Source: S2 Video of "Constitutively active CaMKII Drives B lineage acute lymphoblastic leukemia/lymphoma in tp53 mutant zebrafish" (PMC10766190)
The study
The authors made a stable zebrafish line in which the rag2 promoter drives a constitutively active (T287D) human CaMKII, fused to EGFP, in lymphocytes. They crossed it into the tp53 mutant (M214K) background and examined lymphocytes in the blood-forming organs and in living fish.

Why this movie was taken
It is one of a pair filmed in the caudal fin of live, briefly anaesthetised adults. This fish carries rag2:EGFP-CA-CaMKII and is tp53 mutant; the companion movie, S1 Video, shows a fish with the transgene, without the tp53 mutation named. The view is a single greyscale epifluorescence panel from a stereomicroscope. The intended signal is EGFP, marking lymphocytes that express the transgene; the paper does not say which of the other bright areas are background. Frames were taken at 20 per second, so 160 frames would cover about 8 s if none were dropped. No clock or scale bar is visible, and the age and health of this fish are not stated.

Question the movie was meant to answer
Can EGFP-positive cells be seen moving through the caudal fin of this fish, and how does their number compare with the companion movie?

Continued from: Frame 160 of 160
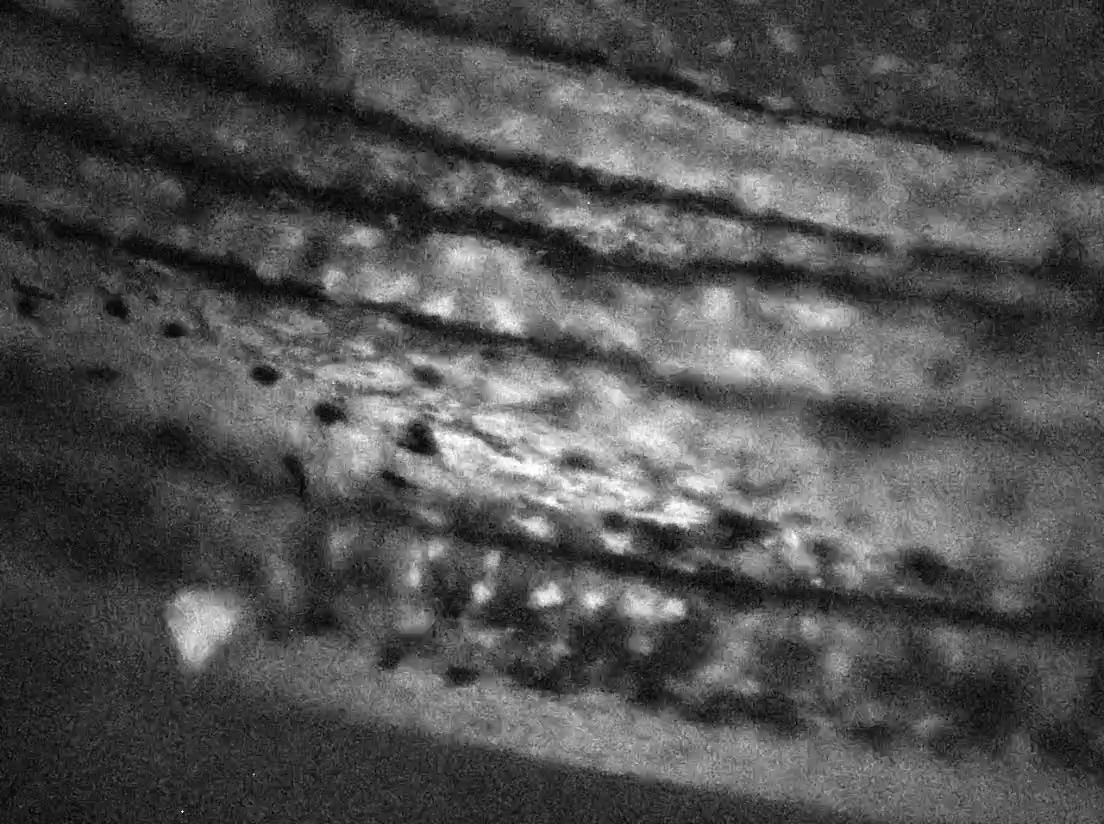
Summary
The caudal fin is a thin sheet of bony rays and soft tissue whose vessels run close to the skin. In this fish the rag2 promoter drives active CaMKII fused to EGFP in lymphocytes, and mutant tp53 weakens the removal of damaged cells. Bright single cells travel along ray-margin vessels throughout the movie, nearly all in the same direction, at roughly ten cell widths per second. Each ray has a core artery flanked by two veins (PMC12924073), so these are probably veins draining toward the fin base.

About five cells were in view at a time from 0 to 2 s, nine from 2 to 3 s, twelve from 3 to 4 s, then eight, falling to six at the end. One bright cell beside the dark band nearest the fin edge can probably be followed for about 5 s; it explains the spots that appear and disappear there from about 4 s. Between about 5 and 7 s, cells left the outermost ray through short cross-branches and reached the vessel at its margin. The rounded spots near the fin edge stayed fixed throughout. Times assume no dropped frames.

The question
Yes: labelled cells can be seen moving through the fin. They are bright against the tissue, whereas red cells would tend to be dark, and moving dark gaps are rare. There is no unlabelled sibling, so other bright blood cells are not strictly excluded.

This fish shows many more than the companion. On average about eight moving cells are tracked at once here, against about 0.5 in S1 Video. At one cross-section per ray-margin vessel, about 20 passages are tracked here in 160 frames, a minimum because dim cells are lost in bright tissue. The companion shows only about five to eight cells in 199 frames. Its cells cross about three times as fast, in image distance per frame, which shortens their time in view, but the difference in passages remains. More vessels are also in view here, and zoom, fin position, age and health may differ. The contrast fits more circulating labelled lymphocytes with mutant tp53, but one fish per genotype cannot establish that, or whether better survival or more division would cause it.

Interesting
1. Cells here move about three times slower than in the companion, if rate and zoom match. Deeper anaesthesia, a different vessel calibre or slower blood in an ill fish could explain it. Confidence is high in the difference on screen, low in its cause. Measuring red-cell speed in both genotypes at a matched ray position and anaesthetic dose would separate these.

2. Cells pass from inside a ray to the vessel beside it in both fish. In the companion, one crosses a ray to a marginal vessel and continues along it, while others inside the ray move the opposite way, as expected of an artery with flanking veins. Confidence is moderate. A vessel reporter would show whether these branches bypass the capillary bed.

3. The fixed spots near the edge, and one in the mottled band, never move; the companion fin also has fixed bright spots. They may be autofluorescent or reflective pigment cells, or EGFP-positive lymphocytes lodged in skin. Confidence is high that they stay put, low on identity. Non-transgenic siblings and a second T-cell reporter such as lck would separate these.

